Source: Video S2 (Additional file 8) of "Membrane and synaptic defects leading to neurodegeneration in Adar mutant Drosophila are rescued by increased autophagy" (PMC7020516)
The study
The authors work with Drosophila lacking Adar, an RNA-editing enzyme active in neurons. Adar null mutants were already known to have locomotion problems and age-dependent brain degeneration. The authors look for genes whose dosage modifies the mutant phenotypes and ask how they act. One gene tested is Tor, a kinase that promotes growth and translation and restrains autophagy.

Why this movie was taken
It accompanies the locomotion tests and is the counterpart of a video of the Adar null mutant alone. The fly is an Adar5G1 null mutant that also carries one copy of the Tor insertion allele MB07988 (presumed null), so Tor gene dosage is halved. Single greyscale view, no fluorescent marker; an adult fly in what appears to be a round dish, with part of the curved rim in view. A blurred mark resembling "45" is visible in the last frame; its meaning is not stated. No fly is visible in the first frame. Fly age, frame interval and scale are not stated.

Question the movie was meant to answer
How does an Adar null fly with reduced Tor dosage move and walk?

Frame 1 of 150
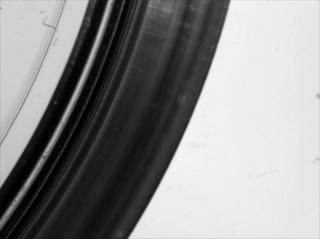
The system here is an adult fly's walking circuitry. In Drosophila generally, descending neurons from the brain start, stop and steer walking, while circuits in the ventral nerve cord drive the leg motor neurons. Feedback from leg sense organs helps time each step, usually so that three legs swing while the other three support the body. Adar works within these neurons, converting selected adenosines to inosine in transcripts that include many for ion channels and synaptic proteins. Without it, flies are known to walk in an uncoordinated way, with leg tremors, and their brains degenerate with age (PMC3902911).

This fly lacks Adar and carries one disrupted copy of Tor, so it probably makes less Tor kinase. That could ease the brake on autophagy, letting neurons clear surplus proteins or damaged components, and could also lower translation. Whether either change helps the circuit is unknown at this point; the movie reads out only the behaviour, such as walking speed, steadiness, leg coordination and pauses.

No fly is yet in the imaged part of the arena: only a sliver of floor shows on the inner side of the curved wall, with a fibre but no body, legs or wings. Its absence says nothing about its ability to walk, since it may be resting or moving just out of view.

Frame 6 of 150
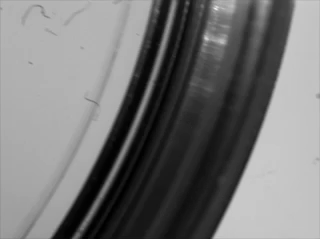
The fly's walking still cannot be read, because no body, legs or wings appear in view. The one change is that the dish moves relative to the camera: after five still frames, the rim and the fibre beside it shift together in a single step, exposing more floor. The operator was probably repositioning the dish to find or follow the fly, so none of this movement comes from its legs. The faint marks outside the wall stay put as the dish moves, so they are not on the fly's floor.

If the fly was standing in the dish, the shift may have stimulated it. In Drosophila generally, leg and antennal mechanosensory neurons detect vibration and jolts, which can trigger freezing or walking. Any walking seen soon after could therefore be partly evoked rather than spontaneous.

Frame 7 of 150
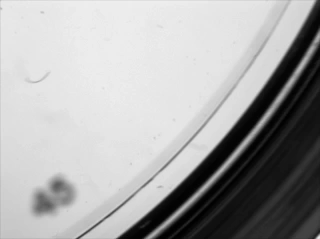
The fly's walking still cannot be assessed, because this newly shown stretch of floor and wall has no fly on it. The two-lobed dark object is not a blurred animal: it has no legs or wings and resembles the number "45", so it is probably a label on a dish surface outside the plane of focus.

The whole scene changes in one frame, with a different section of rim, different fibres and a brighter background. Either the operator moved the dish much further or the recording was cut, so elapsed time, and any delay before the fly responds, cannot be judged across this step.

In Drosophila generally, flies exploring an open arena spend much of their time near the wall. An empty stretch of rim says little about whether this Adar null, Tor-reduced fly does so, since most of the dish remains out of view.

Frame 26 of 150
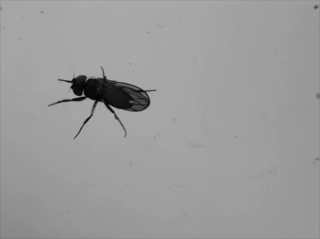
The fly is walking: its leg circuits carry it away from the stretch of wall seen earlier and out over open floor. Measured against debris on the floor, it advances about one body length every three frames up to frame 20, with its heading held within about ten degrees. It then slows and, after leaving view at frame 22, barely advances from frame 23 to 26. Its return to full view then is the operator recentring it, not backward walking.

The forelegs reach forward in turn, one in frame 10 and the other in frame 13, so the ventral nerve cord is probably alternating left and right. By frame 26 both are extended, which fits a pause or slow step. Stepping is sampled too sparsely to establish a tripod gait.

The Adar null, Tor-reduced fly can therefore sustain forward walking, but linking this to lower Tor requires the Adar-only comparison. The curved fibre from frame 7 is still there in frame 10, confirming the same dish.

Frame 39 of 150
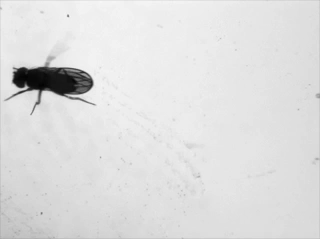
The fly comes out of its slow spell with large course corrections and another pause, so its brain's steering and start-stop commands are reaching the leg circuits. Measured against floor debris, its heading swings about 18 degrees one way by frame 29 and about 35 degrees back by 32, with some sideways drift, while the floor marks do not rotate. In frame 28 the middle and hind legs of one side are drawn up beside the abdomen and the body looks foreshortened, so it probably leans for a moment; a wobble, a side-step or a brief wing-grooming move would all fit.

It then walks about a third of a body length per frame to 34, stands almost still to 36, and sets off again, covering about 0.7 body length by 37 and 0.6 more by 39. That restart comes with a turn of about 17 degrees, most of it reversed by 39. In flies generally, such turns come from unequal left and right stepping; here they could be normal exploration or mild unsteadiness.

One leg is blurred in frame 39 while the legs on the other side stay sharp, probably a fast swing against slower or planted legs. No fall is visible, though brief tremor could be missed. The streaks now behind the fly lay ahead of it in frame 33, so they are not a trail from this pass.

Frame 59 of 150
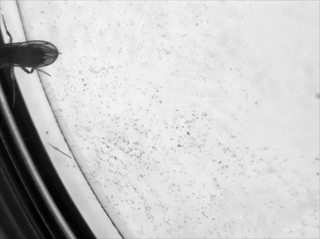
The fly turns toward the dish wall, stops, reorients, walks briskly to the wall and then nearly stops there, so this animal can still switch between turning, running and pausing. It is out of view only around frame 41; by 43 its heading has swung about 30 degrees. It slows over the next two frames and, measured against the fibre beside the rim, stands still from 46 to 48. From there it rotates about 35 degrees back by frame 52. It covers about one body length from 49 to 52 and about another by 56, then barely moves to 59.

One foreleg reaches to the rim's edge in frame 52. Touch receptors on the leg probably report the contact, letting leg circuits adjust foot placement. At the wall the abdomen swings round by roughly 25 to 30 degrees between 55 and 57, then partly back by 58, and the legs change footholds though the body hardly advances. That fits probing the wall or starting to climb, but also difficulty at the step. The head and forelegs are out of view, so these cannot be separated.

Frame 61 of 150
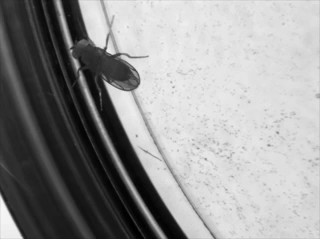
The fly ends its pause at the wall by pivoting almost on the spot, so its steering circuits can turn the body without first driving it forward. From frame 59 to 60 it does not move: body and fibre shift together as the dish is moved. By frame 61 the heading has swung about 30 degrees toward the line of the rim. The head stays nearly in place while the abdomen swings round, and the legs take new footholds.

The head and forelegs, now visible over the wall bands, suggest that the fly was probing the wall or bracing against it, with no sign of a fall or slip. Foreleg or antennal touch probably prompted the turn; in flies generally, such contact often leads to walking along the edge. The dish movement could also have evoked it. The turn is complete between two frames, but its speed cannot be read: in the earlier walking, larger advances recur every third frame, so the gaps between frames are probably unequal and this may be a long one.

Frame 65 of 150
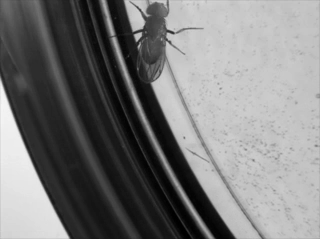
The fly completes its turn away from the wall, pivoting from facing the rim to angling slightly back toward open floor, with little forward travel. Against the fibre it hardly moves from frame 61 to 62. It edges forward by 63 at nearly the same heading, then rotates about 50 degrees over the next two frames, passing the line of the rim in 64. That fast phase came while the dish was almost still, although the preceding movement could still have prompted it.

Two feet on the floor side stay close to their footholds from 61 to 63 as the body shifts over them; by 65 one has moved to a new hold while a hind foot beside it stays put. The ventral nerve cord is therefore probably holding some legs in stance while others step, which keeps this pivot stable, with no visible slip or fall. Turning past the rim could be a choice to leave the wall or an overshoot; the next heading should help separate these.

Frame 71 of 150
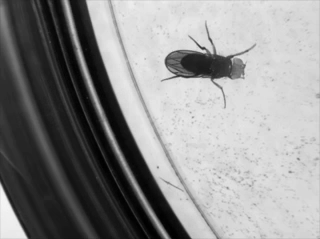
The fly leaves the wall and heads back over open floor, curving as it walks rather than pivoting in place. Measured against floor debris, it rotates about another 90 degrees, in the same direction as before, while advancing roughly one body length. The turn is brisk to frame 67, nearly stops between 68 and 69, then resumes. The dish stays still from 66 to 69 while the fly turns about 35 degrees, so its own legs drive at least that part.

The hind foot on the inside of the turn holds its place to frame 67 while the middle foot beside it steps forward between 66 and 67. Probably, steering commands shorten or redirect inner steps while ventral nerve cord circuits preserve support; no slip is visible.

This heading makes a brief overshoot of the rim, raised earlier, less likely. The fly is probably leaving the wall, although one persistent turn cannot exclude a one-sided steering bias or a response to handling.

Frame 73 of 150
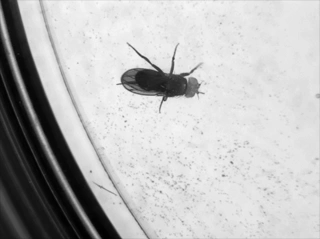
The fly stops turning and begins a short, slower advance, so its leg circuits switch from curved to nearly straight walking. Against floor debris and the fibre, its heading changes by no more than a few degrees, while the body moves about a third of its length. The first step carries it partly sideways, the next mainly forward. That the turn ends here weakens the earlier suggestion of a persistent steering bias.

The middle foot on one side stays planted throughout. From frame 72 to 73, the hind foot behind it swings forward while the opposite hind foot holds and the opposite middle foot moves. Diagonally paired support like this is part of a tripod gait, probably timed by ventral nerve cord circuits and leg feedback. The visible foreleg appears to shift when a strict tripod would hold it planted, so full coordination remains unproven. The dish is also being moved, so handling may influence the pace.

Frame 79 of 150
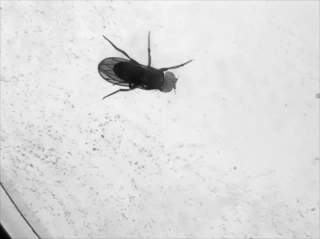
The fly settles into nearly straight walking, and its legs now show clear tripod coordination. Against floor specks it advances about 1.4 body lengths away from the wall while its heading wavers only a few degrees, further weakening the idea of a fixed steering bias.

Between frames 76 and 77 the foreleg and hind leg on one side and the opposite middle leg all take new footholds, while the middle foot on the first side stays planted to frame 78. That strengthens the partial tripod seen earlier and suggests that ventral nerve cord circuits can still group the legs properly without Adar. By frame 79 the planted middle foot has stepped, while the hind foot beside it and the opposite middle foot hold. The visible foreleg moves too, so the pattern is not strictly tripod throughout; the far foreleg is hidden.

Progress comes in larger jumps to frames 76 and 79, which may be bursts of walking or uneven frame timing. No slip or fall is visible.

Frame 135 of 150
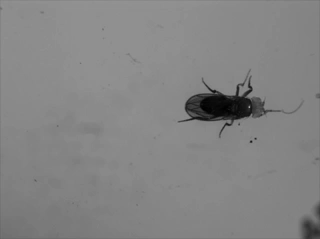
The fly recrosses the dish in a long stop-and-go walk, so its leg circuits can sustain travel and its brain can halt and restart it repeatedly. The floor can be followed frame to frame, and it ends about nine body lengths from its place at frame 79, along a path of about eleven. The three specks and curved fibre it left behind early in the movie are beside and ahead of it again.

It first breaks its straight run, swinging about 45 degrees almost in place by frame 82, standing to 84, then turning about 65 degrees back by 89. Another turn of about 40 degrees (92 to 94) ends in a short stop to 96. Its steadiest run is 99 to 112, about 3.4 body lengths with a slow drift in heading. It stands still at 112 to 114 and 121 to 123, restarting each time. In flies generally, such halts come from inhibition of descending walking commands or from resistance at the legs (PMC11446846).

The body seems to lean at 82 to 84 and again at 128 to 129, with one side's legs spread and the other's tucked close, which may be mild unsteadiness; no fall follows. Fly and hand-moved dish both make larger jumps every third frame, so these are probably longer gaps between frames, not bursts.

By 135 one foreleg is swept back and the middle leg behind it reaches forward, as in a stride, while the opposite foreleg's tip meets the fibre.

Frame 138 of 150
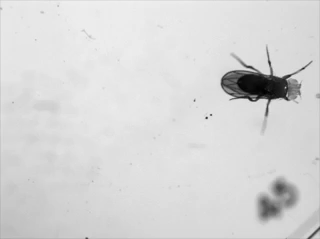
The fly walks nearly straight in an alternating tripod, the clearest leg coordination so far. Against the specks beside it, it covers about one body length, more than half of that by frame 136; the smaller later advances could mean slowing or uneven frame timing.

From 136 to 137, the foreleg and hind leg on one side and the opposite middle leg keep their footholds while the other three move forward. The roles then swap: by 138 the first three are stepping, with that hind leg and middle leg blurred in mid-swing, while the other side's foreleg and the opposite middle leg hold. Without Adar, ventral nerve cord circuits can probably still couple the legs in antiphase, though this cannot show what reduced Tor contributes.

One hind leg is the exception: it keeps shifting forward with the body to 138, so it may land late or drag slightly. The earlier fibre does not follow the foreleg, so the fly probably walked over it rather than pulling it.

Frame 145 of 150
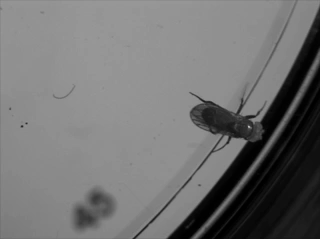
The fly crosses the last open floor to the wall, then slows sharply and meets the rim more squarely, much as it did on its earlier wall visit. The label and curved fibre show that this is the stretch of wall seen near the start, so it has come back across the dish. Against the floor specks it covers nearly two body lengths, almost straight to frame 141. Its heading then swings about 15 degrees toward the wall by 143, and it advances only about a tenth of a body length per frame to 145.

One foreleg reaches the wall band by frame 143, so touch probably helps brake the walking circuits, although vision could contribute. Both hind feet hold from 143 to 144, giving the body support. It is unclear whether the fly is probing or starting to climb.

Larger advances keep recurring at three-frame spacing to 142, favouring uneven frame timing over bursts; frame 145 should be such a long gap, yet the fly barely advances, so the slowing is real. Between 139 and 141 one hind foot travels with the body while the middle foot beside it holds to 140. The opposite middle foot is still moving forward too, which fits an ordinary tripod swing better than dragging; no fall is visible.

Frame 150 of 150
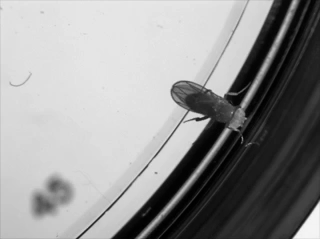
The fly ends its pause and pushes into the wall zone, so its leg circuits can restart walking after contact with the rim. Its body stays put to frame 147, when a hind leg blurs in swing. By 148 the fly has advanced about a third of a body length. One foot on the other side keeps its hold on the line near the rim, so it probably supports the body as it passes over. That jump matches the uneven frame timing, and dish movement may have prompted it.

From 148 to 150 the body edges sideways by roughly a fifth of its length. A mirrored image appears ahead, and a foreleg reaches toward its own reflection, probably feeling for the wall. The body is not foreshortened, so it has not yet climbed a steep surface.

Across the visible footage, this Adar null, Tor-reduced fly walks, turns, pauses and restarts without a visible fall. Whether reduced Tor improves this still depends on the Adar-only comparison.

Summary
In flies, descending brain neurons start, stop and steer walking, while ventral nerve cord circuits and leg feedback time the steps. This fly lacks Adar, which edits neuronal transcripts, and carries one disrupted Tor copy. That probably lowers Tor activity and could ease the brake on autophagy, though the movie shows only behaviour.

No fly is visible in frames 1 to 7. It walks across open floor from 9 to 20, slows by 26, swings its heading to both sides (26 to 32), pauses (34 to 36) and walks on. It turns, stands (46 to 48), reaches the wall around 52 to 56, nearly stops, pivots (60 to 65) and curves away (66 to 71). It then recrosses the dish in a stop-and-go walk (73 to 141), with a pivot at 80 to 89, its steadiest run at 99 to 112 and stops at 112 to 114 and 121 to 123. It returns to the first stretch of wall, slows by 143 to 145, and pushes into the wall zone by 148. The footage can be followed continuously from frame 8. Dish handling may have evoked some of this activity, and real time is unknown.

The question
The movie answers the question well for this one fly. The Adar null, Tor-reduced fly crosses the dish and comes back: it covers about nine body lengths between frames 79 and 135 alone. It runs forward at about a third of a body length per frame early on (10 to 20), steers, pivots, halts and restarts. Tripod coordination is clear at 76 to 77 and 136 to 138, although one hind leg departs from it. No fall or visible tremor occurs, but the body seems to lean briefly at 28, 82 to 84 and 128 to 129.

In the paper's Adar-only movie (Additional file 7), flies seen at about twice the magnification mostly stand (for example 76 to 116 and 130 to 150), shift their legs and turn on the spot; while in view they travel about a body length or less, and none makes a sustained run. The contrast fits better walking with less Tor. It rests on a few flies in different views, with unknown ages and frame intervals and no wild-type movie, so it does not prove that Tor dosage is the cause.

Absolute speed, time spent walking and brief tremor cannot be judged. Every third gap between frames is probably about twice as long, since fly and dish both move about twice as far across it.

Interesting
First, one hind foot keeps moving forward with the body when it should probably be planted (136 to 138). A similar movement of the other hind foot at 139 to 141 looks like an ordinary tripod swing. Adar mutants are known for uncoordinated locomotion and leg tremors (PMC3902911), so the first could be residual weakness, or simply a late swing. Confidence is low; high-speed footprint imaging across all genotypes would test it.

Second, both wall visits bring sharp slowing and foreleg reaching (52 to 59, 143 to 145), and the first ends with the fly leaving the rim. Touch may brake walking and prompt steering. I am confident of the slowing, but not its cause, because the fly also stops on open floor. Undisturbed tracking, with foreleg mechanosensory neurons silenced, would help.

Third, the head looks dark while the fly heads one way (9 to 51) and several times brighter after it turns round (71 onward). The change follows heading, so it probably comes from the side lighting, and the movie cannot tell whether the eyes lack screening pigment. Poor vision could still affect wall responses independently of Adar or Tor; checking eye colour and matching it between genotypes would settle this.

